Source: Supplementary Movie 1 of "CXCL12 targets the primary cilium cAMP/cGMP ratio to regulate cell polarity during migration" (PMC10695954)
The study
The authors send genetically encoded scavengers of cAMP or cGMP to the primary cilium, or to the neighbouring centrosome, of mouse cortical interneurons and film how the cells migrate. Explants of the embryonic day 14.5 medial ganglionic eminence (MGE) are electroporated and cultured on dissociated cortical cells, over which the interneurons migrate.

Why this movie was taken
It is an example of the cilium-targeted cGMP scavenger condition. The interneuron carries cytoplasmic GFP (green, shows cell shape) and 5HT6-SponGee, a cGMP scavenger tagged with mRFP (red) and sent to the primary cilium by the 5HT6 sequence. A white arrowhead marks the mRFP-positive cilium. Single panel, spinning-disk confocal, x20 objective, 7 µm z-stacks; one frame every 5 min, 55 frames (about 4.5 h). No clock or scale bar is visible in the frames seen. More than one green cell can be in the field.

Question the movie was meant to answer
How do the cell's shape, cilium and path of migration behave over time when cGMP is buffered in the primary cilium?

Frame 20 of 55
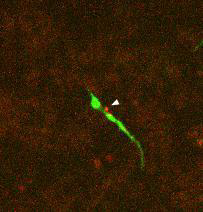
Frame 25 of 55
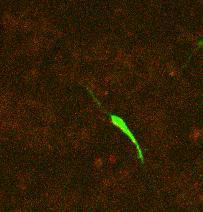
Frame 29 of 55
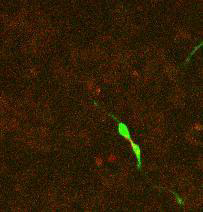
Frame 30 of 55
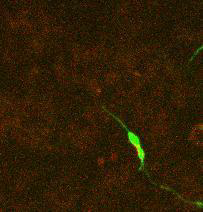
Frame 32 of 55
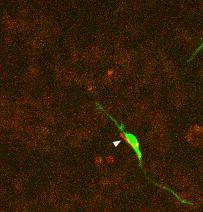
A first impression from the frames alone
The cilium keeps to one flank for many frames, then changes flank around two changes of migratory state. Frames: the mRFP signal is arrowed on one flank of the neck in frames 14-20, then on the opposite flank from frame 21 through frames 22, 24 and 27. The hour-long nuclear standstill ends just after this switch. The signal stays on the second flank, with changing shape, through frames 32-36. It then appears at the other side and rear of the soma in frames 38-39, as the soma starts to move backward. Earlier notes describe swinging but not these long one-sided periods or their coincidence with changes of state. Inference: the basal body may rotate around the nucleus or neck when the microtubule cage is rearranged, so a flank change could mark re-orientation of the nucleus-centrosome link. Alternatively, the cell body rolls, or a cilium dragged by the substrate flips passively. Two coincidences in one cell are weak evidence.

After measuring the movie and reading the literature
Neuron's cilium switches sides; link to movement unproven
In one filmed migrating neuron the cilium marker lay on one side of the cell for about half an hour and then on the other for over an hour, but the switches matched changes in the cell's movement no better than chance.

What the timing claim needs is a test of whether the cilium changes flank when the cell changes its behaviour more often than by chance. It came out against the claim. Over the whole movie 2 of 5 flips lie within one frame of a step onset, where chance gives 0.59, and 5 of 6 onsets between frames 12 and 43 have no flip nearby. A circular-shift test gives P=0.40, and approaches significance (0.06) only when the second event is placed by hand. Control cells and a centriole marker, which the mechanism needs, are not available.

The one-sidedness is real in this one cell. Red signal outside the green outline lies north-east of the cell axis in 7 of 7 frames from 14 to 20, crosses at frame 21, and lies south-west in 11 of 11 scorable frames from 22 to 36. Changing the threshold, outline, axis fit or channel alignment leaves this pattern in place, at worst 5 of 6 and 7 of 7. Frames without arrows show it too. The second switch is weaker: on axis at 37, north-east at 38-40, then near the axis or unscorable.

The first switch does fall within one frame of the soma's first step after its standstill. The second does not fit: the soma starts to retreat at 32-33 and runs backward only from 44-45, while the switch is at 37.

How the signal changes side is untested. My first reading was a swinging tip on a midline base. The measurement speaks against it: red inside the cell is on the same side as red outside in 20 of 23 frames, and in all 15 where it is clearly off axis, although the touching parts blur together. Sliding of the base, regrowth at a new place, rolling of the cell and drag all remain. The label also marks soma rim and swelling.

The authors' published review replies, which cite these movies, already say that the cilium moves laterally in the membrane, does not always bud from the same point and follows the centrosome. Figs 1, 3, 4 and 5 and Supplementary Fig. 4 show sparse arrowed stills and no score of side. A review they did not write describes emergence and rearward orientation, not flank. Movie 2 could not test repetition, because the measure misses the frames its authors arrowed.

What remains new is a side score for one cell and one clean switch. The known mobility of the cilium, with incidental timing, is the likeliest account (about 0.6, inference).

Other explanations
1. Basal body or nucleus-centrosome link re-orients and the flank change marks a new migratory state: 0.1. For: first switch within one frame of a step onset; inner red changes side with outer red (20/23). Against: 5 of 6 onsets without a flip, 2 of 5 flips near onsets against 0.59 by chance, P=0.40, second switch 7.5 frames before the backward run.
2. Rolling of the cell or drag by the substrate: 0.2. For: inner and outer red change side together; cell axis turns by tens of degrees over the movie. Against: at the first switch (20 to 21) soma and axis barely move (axis 43 in both frames); no surface marker to show roll.
3. Artefact of bleed, axis, channel offset, arrow, or Golgi and membrane red: 0.05 for the first switch, about 0.3 for the second. Against, first switch: holds in 12 variants including 1 px channel shifts and unarrowed frames. For: red is not confined to the cilium.
4. Effect of cGMP buffering on side: not testable, no control movie supplied; 0.05.

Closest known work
Nearest: PMC10695954 (opened, source). Same cell type and movie; lateral movement and changing exit point stated in its review file. Left as new: only the frame-by-frame side score of one cell and the null timing result.
PMC9658458 (opened, review): says the cilium emerges before nucleokinesis during swelling formation and points mainly opposite to migration in rostral stream neurons, and that the interneuron cilium is very dynamic with orientation unstudied in detail. Same theme; front-rear, not left-right. Primary papers not opened.
PMC4522564 (opened, passages): MGE cells, mother centriole docks to the membrane at any distance from the nucleus; fixed EM, no flank.
PMC12256549 (opened, passages): fibroblast cilium and centrosome re-orient before migration; other cell type.
PMC12309678 and PMC7642122: search openings only; no flank data seen there.

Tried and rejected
- First automated offset merged background specks; replaced by largest red object and red outside GFP.
- 'Free tip swings on a midline base', held in my first draft: withdrawn, since inner red follows outer red (r=0.90, 20/23).
- Clustering of flips at changes of state: at or below chance.
- Movie 2 side runs: first script lost the soma and crashed; a hand-seeded rerun fails on the arrowed frames, so not usable.
- Sides before frame 13 (frames 3-7 score + in the base run) not relied on: branching bends the axis, and frames 3-4 change sign with a 1 px channel shift.
- Micrometres: not attempted, no calibration.

